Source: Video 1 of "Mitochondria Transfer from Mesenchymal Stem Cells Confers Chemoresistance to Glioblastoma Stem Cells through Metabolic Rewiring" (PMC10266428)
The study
The authors grow primary human glioblastoma stem cells (GSCs, from resected patient tumours) with mesenchymal stem cells (MSCs, from bone marrow of healthy donors), and study how the two cell types interact and what this does to GSC metabolism and drug response.

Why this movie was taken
It is part of the first, basic description of the coculture; no drug treatment is mentioned for it. MSCs were prelabelled with red MitoTracker (mitochondria) and GSCs with green CellTracker (whole-cell label). Colours are overlaid on a grey background that looks like transmitted light. Left panel: wide field with a white box; right panel: enlargement of the boxed area. Scale bars 100 µm in both panels. The printed clock runs from 00d00h00m to 01d10h30m (34.5 h) over 70 frames, so about 30 min per frame. Which GSC line and MSC donor were filmed is not stated.

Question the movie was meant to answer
Do MSCs and GSCs make physical connections in coculture, and does any mitochondrial label pass between them?

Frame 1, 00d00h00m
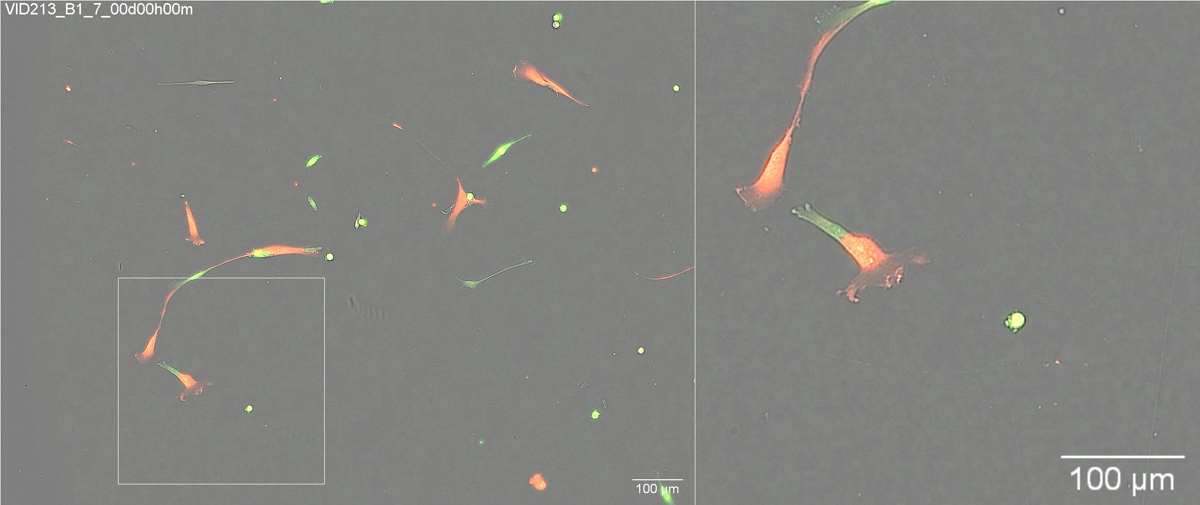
This is a sparse coculture of two migratory human cell types. MSCs are stromal cells that spread on the substrate and crawl using actin-rich protrusions; GSCs are tumour cells that can also elongate and move along surfaces or neighbours. In other cocultures, such cells touch through adhesions, gap junctions or tunnelling nanotubes, thin actin-based bridges that can carry mitochondria. The experiment asks whether such links form here, and whether MitoTracker loaded into MSC mitochondria later appears in CellTracker-labelled GSCs.

Contacts already seem to exist as the clock starts. In the enlarged area, one MSC has a fan-shaped leading edge and a long, tapering process that reaches a CellTracker-positive cell, part of a chain of alternating MSCs and GSCs. Nearby, a slender GSC lies end to end with a second MSC, whose far side spreads into ruffled protrusions. The two labels meet at a fairly sharp border, so the cells are probably abutting, with no clear sign of exchange; overlap or a fused cytoplasm cannot be excluded. Other GSCs are elongated and alone, while round, bright ones, including one in the enlarged area, are poorly attached, dividing or dying.

Several free GSCs, including that round one, already carry MitoTracker-channel signal. This baseline could be leaked dye, transfer before filming or some spectral bleed-through, so mixed label alone cannot show transfer here; because the MitoTracker signal is diffuse at this resolution, later spread could also be leaked dye.

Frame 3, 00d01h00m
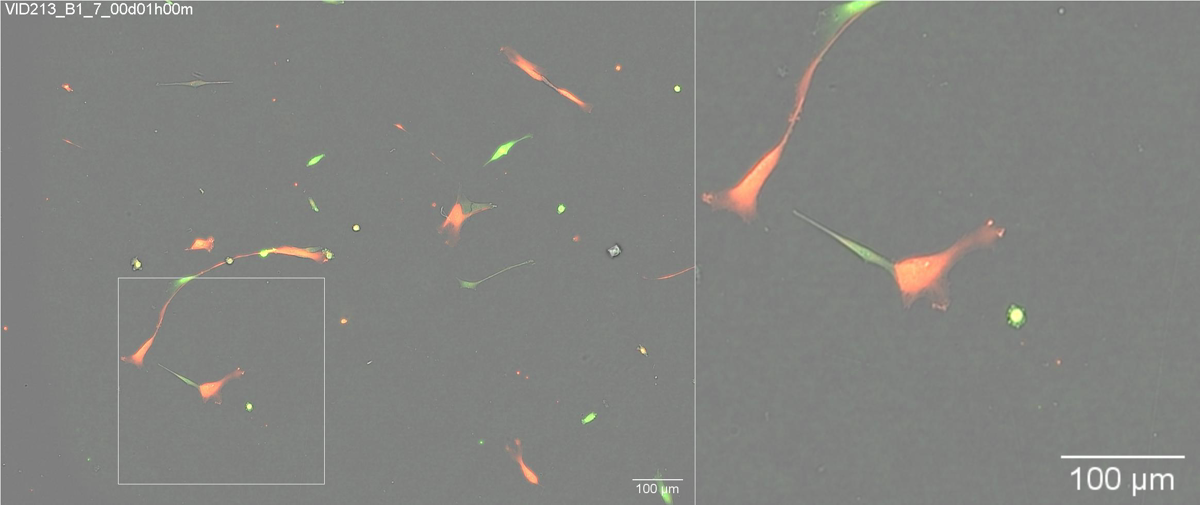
The paired MSC is crawling away from its GSC partner, and the contact between them holds under what looks like tension. The MSC first replaces its ruffled front with two competing arms, then mostly withdraws the thinner one and advances along the other, its body moving roughly 50 µm. The GSC's far tip stays almost fixed while its contact end moves with the MSC, nearly doubling its length and drawing its spread foot into a thin fibre. Adhesion at the junction, probably cadherin-based, could let the MSC tow it, though the GSC may also be actively following. The MitoTracker boundary stays sharp, so no transfer is evident.

The neighbouring MSC advances its fan the opposite way, keeping its long process in the chain.

Elsewhere, a round GSC on an MSC appears to flatten beside it, and a compact MSC elongates. This favours incomplete attachment over division or death for some of the rounded cells noted earlier.

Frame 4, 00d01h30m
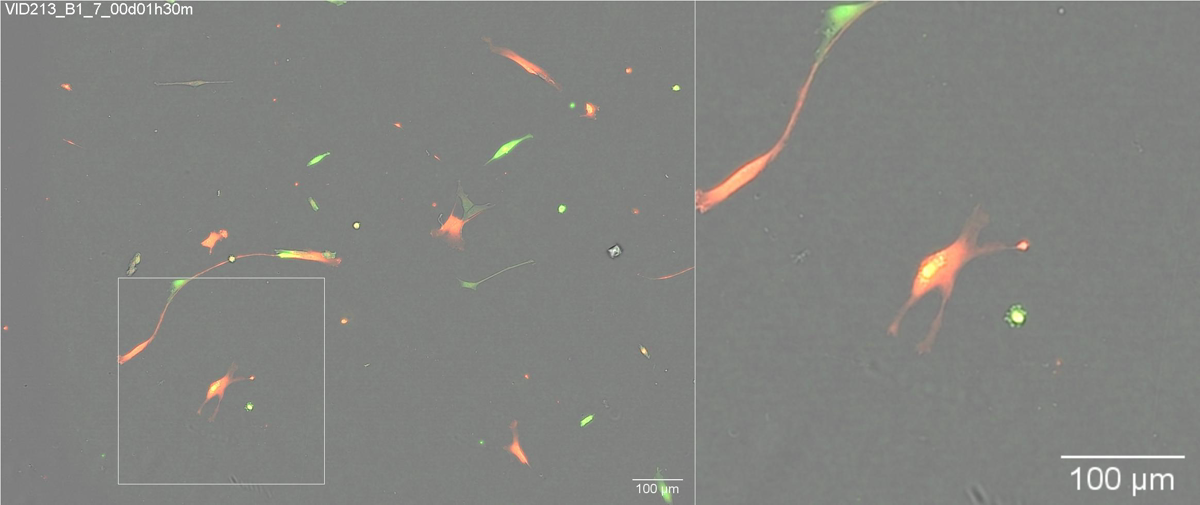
The GSC under tension has apparently let go of the substrate at its far end and recoiled onto its MSC. Its long, thin body is gone, and a compact, bright CellTracker mass with a bumpy outline now sits over the MSC body. The junction with the MSC probably outlasted the GSC's weaker distal adhesions, so stored tension and actomyosin contraction pulled the cell in; active climbing is also possible. The overlapping labels most simply mean one cell lying on another, and rounding would concentrate the dye. Engulfment cannot be excluded, but this is not evidence of mitochondrial transfer.

The MSC body barely moves, instead sending out two slender arms on one side while its former leading arm thins, so it has lost clear polarity.

The chain MSC collapses its fan into a spindle yet keeps its process on the GSC. Farther along, a GSC stretches over another MSC. Two MSCs joined end to end have separated, one becoming compact, so some contacts do break.

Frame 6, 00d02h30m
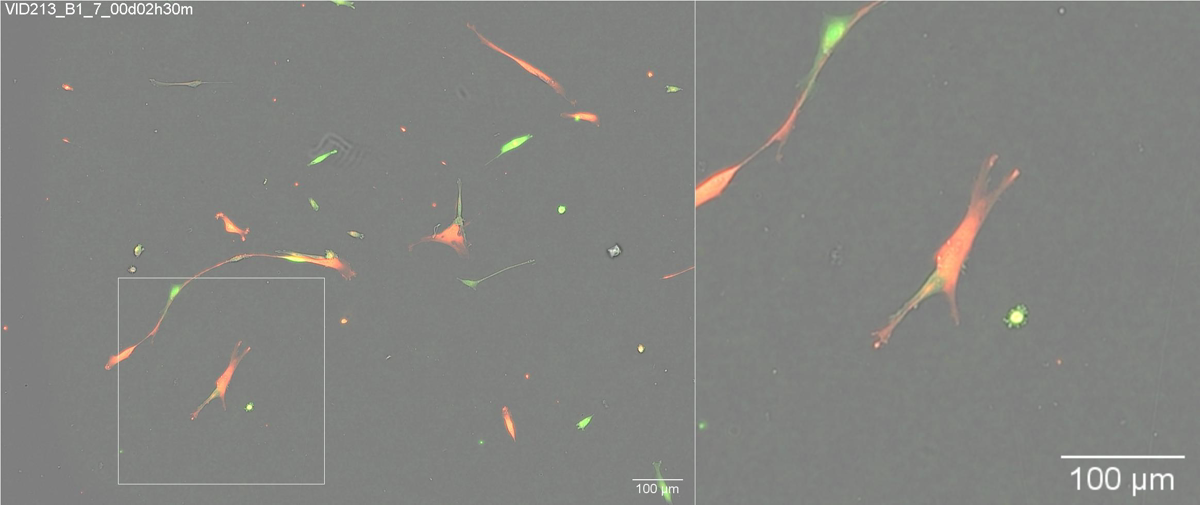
The GSC that recoiled onto its MSC is spreading again, using its partner as a surface. Its compact mass first slides to the MSC's edge and puts out a ruffled margin, then stretches into a thin, dimmer sheet along one MSC arm, as expected when the same dye fills a flatter cell. This makes engulfment or death unlikely and supports one cell lying on another; overlap along the arm still cannot be read as mitochondrial transfer.

The MSC meanwhile regains a long axis, merging its far arms into one broad front that later forks, and advances while the GSC trails.

In the chain, the MSC body pulls away and its process thins to a thread, with a small flare left partway along. The GSC extends cytoplasm down this process towards it, so the link is stretched but intact, probably a drawn-out cell process rather than a newly grown nanotube. A round cell on the chain's other process flattens along it, again suggesting that MSC surfaces support GSC attachment.

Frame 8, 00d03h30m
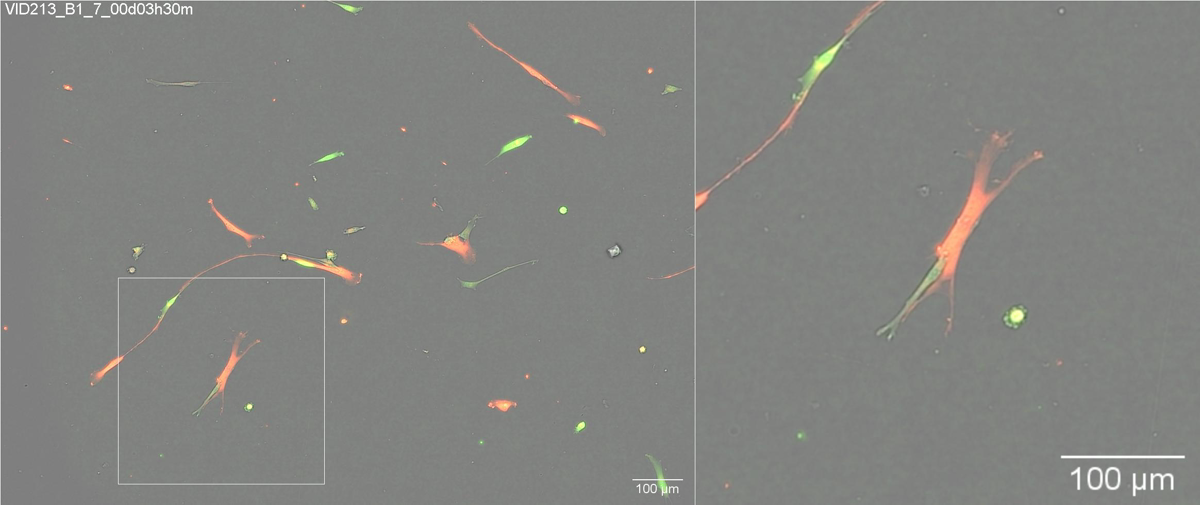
The GSCs are using MSC processes as tracks. In the chain, the MSC body draws farther away and its process stays continuous as a longer, thinner thread. The linked GSC first sends a ruffled front along it, and then in the last half hour its body shifts about 20 µm the same way and narrows to a spindle. This front-first, body-later sequence suggests active crawling, perhaps with some pulling by the MSC. On the chain's other process, the flattened cell probably glides roughly 90 µm in the hour before rounding beside the next GSC, so rounding can be reversible.

The recoiled GSC now slides off its MSC, elongating with its own forked foot as the MSC arm beneath it narrows and loses its flared end. The labels separate with no obvious MitoTracker left in the GSC, supporting stacking rather than transfer, though faint transfer could go undetected.

On the triangular MSC, another GSC shortens its long process and gathers onto its partner, a second example of retraction toward an MSC.

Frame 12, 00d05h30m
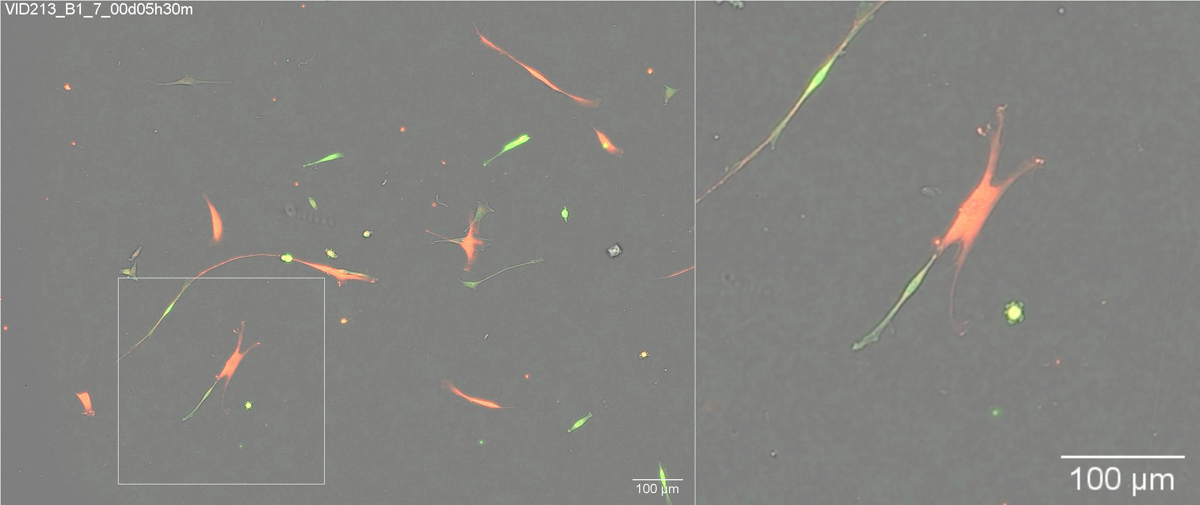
The chain link under tension gives way, and in the enlarged pair the MSC and GSC are reduced to a tip contact. From about 04h30m the chain's departing MSC separates from its thread, and it then becomes compact and moves off, leaving a gap of about 100 µm. A MitoTracker-positive strand stays beside the GSC, whose own forked front extends along it. Either the MSC process snapped, or much of the thread belonged to the other MSC, so my earlier assignment of it to the departing cell is uncertain. Such a remnant could hand MSC material to the GSC, but side-by-side label does not show uptake.

In the enlarged pair, the MSC withdraws the arm beneath the GSC by 05h00m, leaving thin retraction fibres, and its body shortens and broadens. Its opposite arms thin, extend and retract with little net advance. The GSC becomes a spindle joined to a MitoTracker-bright nub by a fine tip, probably a residual adhesion rather than a new nanotube.

Elsewhere, a round GSC becomes a spindle, again consistent with attachment.

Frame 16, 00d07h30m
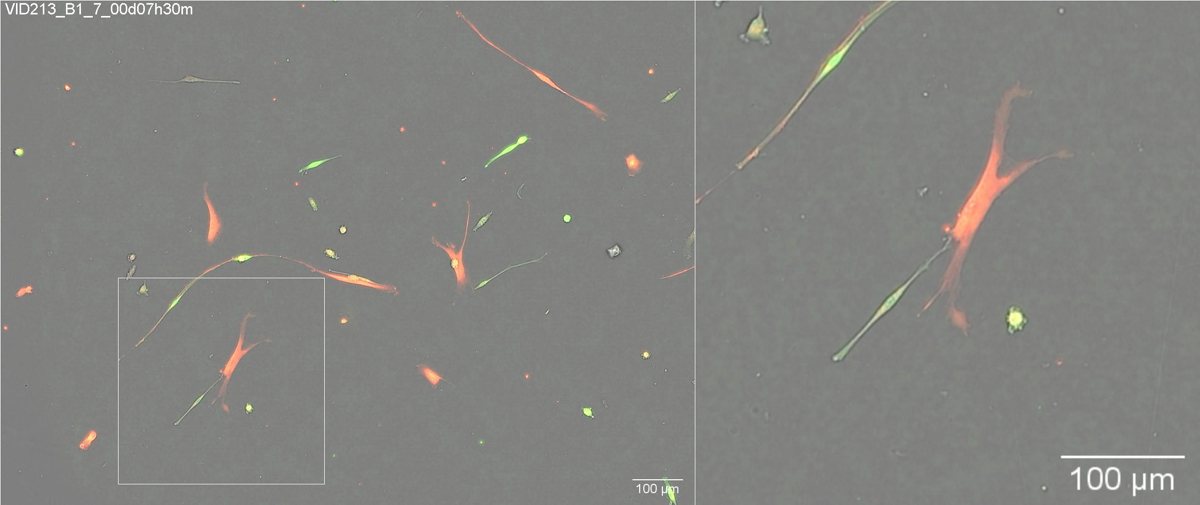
GSCs keep using MSCs as a surface, now attaching, gliding and letting go without fusing. On the branched MSC, a thinly stretched GSC abruptly gathers between 06h00m and 06h30m into a compact CellTracker-bright body, which then stays on its partner. This third recoil suggests contractile tension pulling GSCs toward their stronger MSC adhesions. Contact is not always kept: a second GSC narrows and separates from an MSC arm by 07h00m, while a third meets the MSC's end with its foot, then withdraws to a spindle.

On the chain process, the CellTracker-bright GSC gathers into a compact, lobed body and travels about 85 µm toward the next GSC, elongating again by 07h30m. The paler GSC that had reached it is no longer separate, so it probably rides along or lies underneath; a GSC can therefore move along an MSC process while contracted.

In the enlarged pair, the MSC re-extends an arm beside the GSC, but the GSC's body moves away, drawing its tip into a thread roughly 50 µm long. It forms by stretching an existing contact, and carries no obvious MitoTracker.

A distant bipolar GSC rounds up at 07h30m, either preparing to divide or losing adhesion.

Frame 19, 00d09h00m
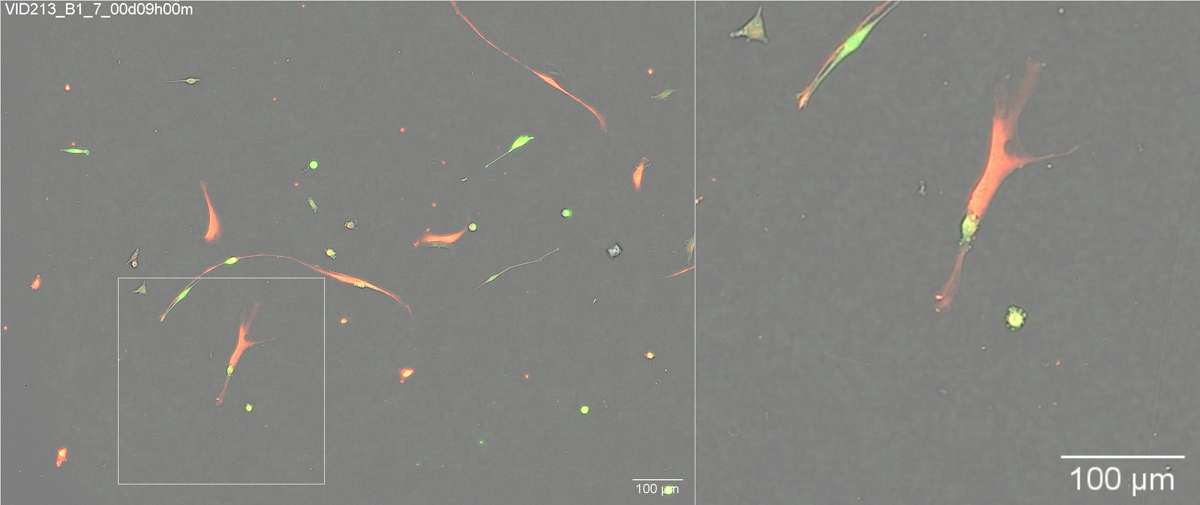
The enlarged pair's thread proves to be a load-bearing link, and the GSC recoils onto this MSC for a second time. The MSC first curls an arm round to touch the GSC body at 08h00m, then draws it back, leaving a small MitoTracker-positive piece beside the GSC. The GSC's thread stretches to about 80 µm by 08h30m. By 09h00m the GSC is a compact, blebby mass against the MSC, having probably lost its distal adhesions and contracted. The piece is no longer separate; bright spots now mark the arm tip, so the MSC may have recovered it. Uptake by the GSC is not shown.

In the chain, the GSC's front and the MitoTracker strand shorten together by roughly 70 µm, with label gathering at the tip. This favours a retracting process of the remaining MSC over a severed remnant.

An isolated bipolar GSC also rounds by 08h30m, so contraction is probably intrinsic to GSCs, with MSC contact setting where they end up.

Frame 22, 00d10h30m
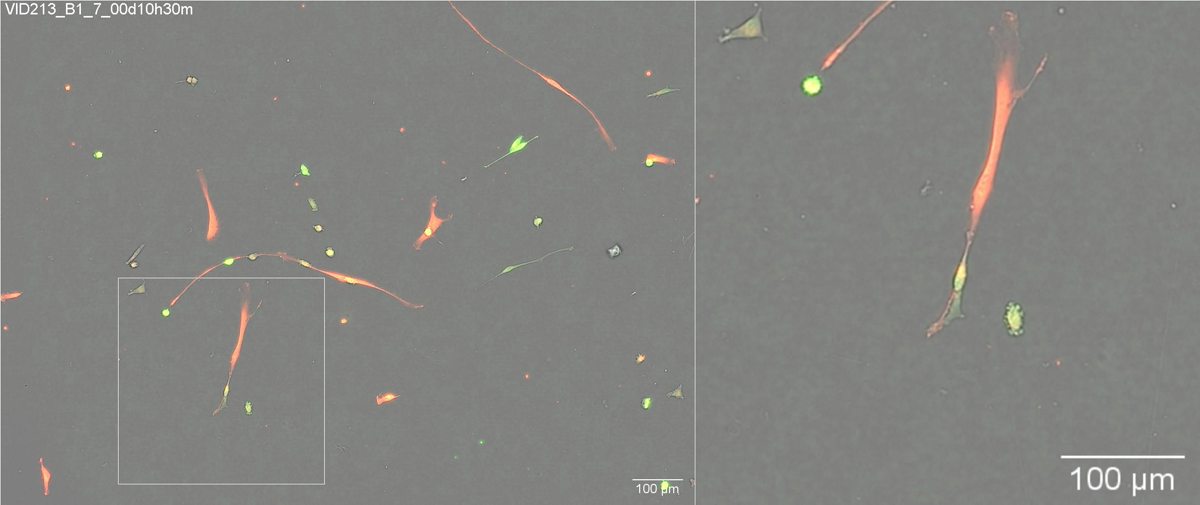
The enlarged pair is pulling apart again: the recoiled GSC has respread and the MSC has repolarised in the opposite direction. By 09h30m the GSC slides down the MSC arm with a ruffled front, then becomes a spindle with a spread foot. The MSC withdraws its side arm and elongates toward its broad far front. By 10h30m a thin thread, roughly 30 µm long with little MitoTracker, joins them, probably a drawn-out contact or arm remnant.

MitoTracker-positive material persists beside the GSC foot, now apparently cut off from the MSC body, so the MSC may be leaving part of its arm behind. The GSC body shows mixed label, but so does the free round GSC nearby; this could be dye overlap or leakage and does not establish transfer.

At the chain's end, the GSC gathers by 10h00m, then rounds up just beyond the MSC's shortened process. This contraction ends in separation, so MSC adhesion does not always hold; mitotic rounding is also possible.

GSCs are also dividing without MSCs. An isolated bipolar GSC, a smooth sphere by 09h30m, is a tight doublet at 10h30m, and a second free round GSC becomes two touching bodies by 10h00m, probably also by division. Some rounding is therefore mitotic rather than recoil.

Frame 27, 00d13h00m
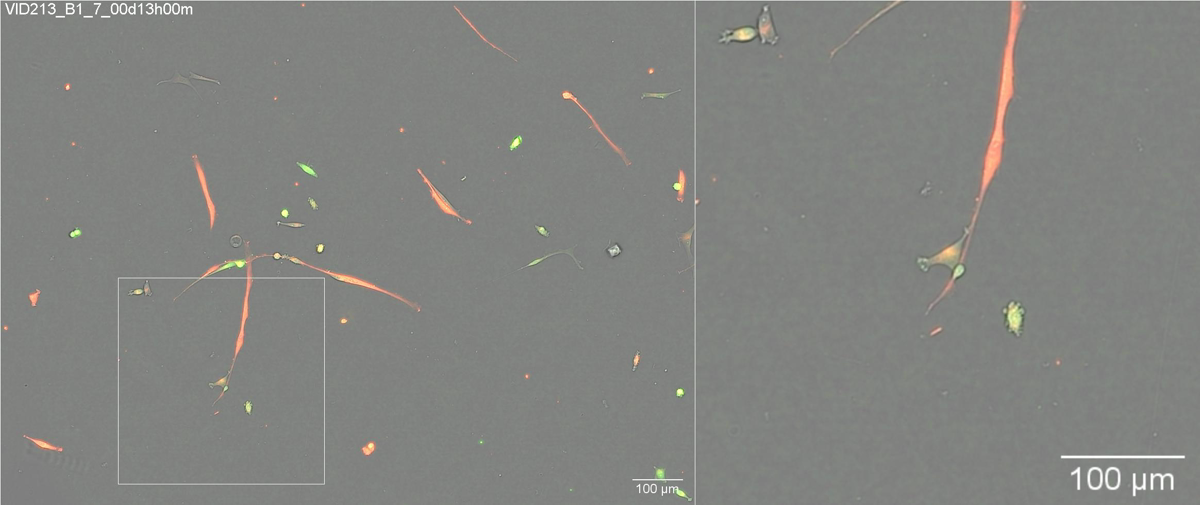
The enlarged MSC is stretching between a new contact and its old GSC contact. Its front advances about 70 µm to reach the chain MSC by 12h30m while its rear narrows. By 13h00m a MitoTracker thread runs from its body past the GSC material to the tail, so the arm I called cut off was probably hidden under the GSC; only a small fragment now lies free.

What I treated as one GSC resolves into two bodies from 11h00m, so the 09h00m rounding may have been division rather than recoil, though two lobes or a hidden neighbour are possible. The upper body fans sideways off the thread and keeps its mixed label, making simple overlap less likely, but dye leakage could still explain it.

The chain's rounded GSC reattaches, elongates and travels over 100 µm along the MSC process, correcting my reading of lasting separation and arguing against mitosis.

Elsewhere, a long MSC strand parts between 12h00m and 12h30m, leaving a MitoTracker-positive piece that is either a torn process or a second MSC.

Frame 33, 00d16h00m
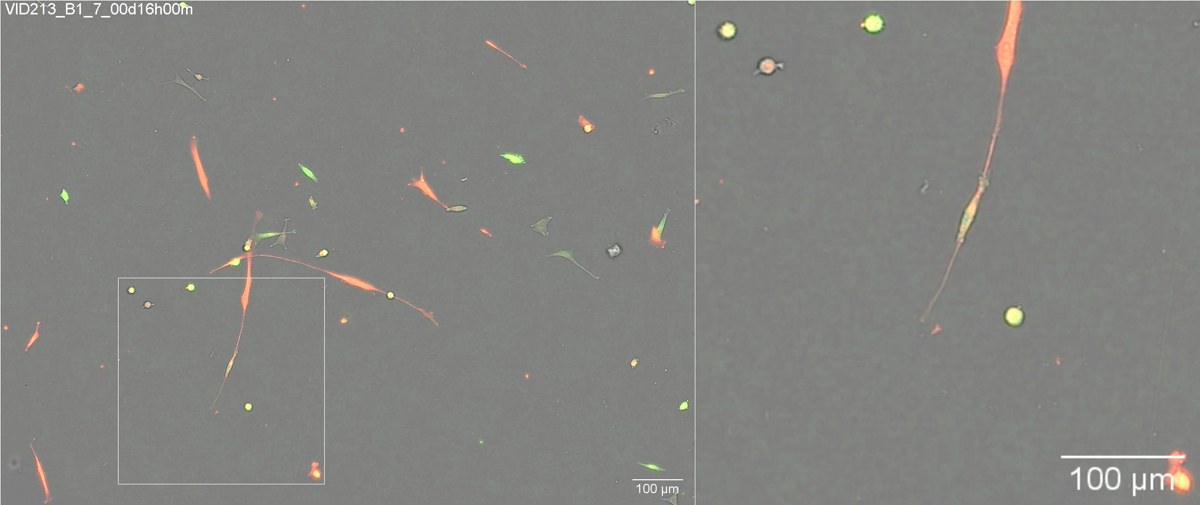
The GSC in the enlarged area leaves the MSC's trailing process, then recoils onto it and crawls after its partner. By 13h30m its two apparent bodies form one triangular cell, so they were probably lobes, which weakens my suggestion of division. It narrows and swings outward until, at 15h00m, only its thin tip touches the MSC. Within 30 min it becomes a compact mass on the process, its body shifting about 50 µm as its outer foot releases. By 16h00m it is a spindle again, aligned with the process and roughly 30 µm nearer the MSC body. Contractility and a tip adhesion stronger than the foot's probably explain this.

The MSC's tail stays continuous throughout, while its body draws away. When the GSC projects clear of the tail, its MitoTracker-to-CellTracker ratio is about 1.2, against 0.5 to 0.65 before the 09h00m recoil, while the free round GSC nearby rises only from about 0.6 to 0.85. Overlap cannot explain this, so the cell has probably gained MSC label, unless the two bodies confused its identity. The label need not be mitochondria: MitoTracker can pass between touching cells by itself (PMC10917768), and unattached mixed-label cells nearby look similar.

Another GSC crawls off the chain and rounds by 15h00m, and two unattached cells also round, so rounding does not require MSC contact.

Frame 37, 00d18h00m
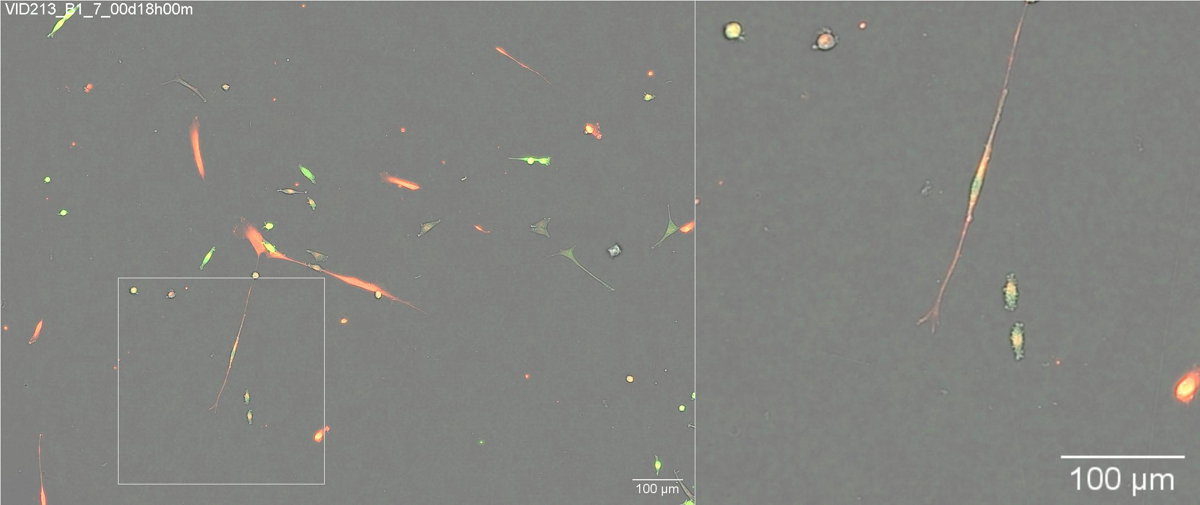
A free GSC completes division without MSC contact, so at least this rounded cell was in mitosis rather than dying. By 16h30m it shows two parallel internal bands, probably separating chromosome sets; it is a doublet at 17h00m, and by 18h00m the blebby daughters have spread and moved about 40 µm apart, suggesting rapid recovery of adhesion and motility. Both carry mixed label centrally, so the division probably shared it between them; whether it came from leaked dye or earlier MSC contact is unknown.

The enlarged MSC's body moves roughly 100 µm to the chain MSC, while its tail stays anchored by a forked foot and stretches to about 300 µm, a drawn-out process rather than a newly built nanotube. The GSC on it stays elongated and shifts only about 20 µm, so it no longer keeps up. The foot now includes what looked like a free fragment, which may never have been detached.

Elsewhere, the triangular MSC shortens into a bar and leaves its rounded GSC partner behind.

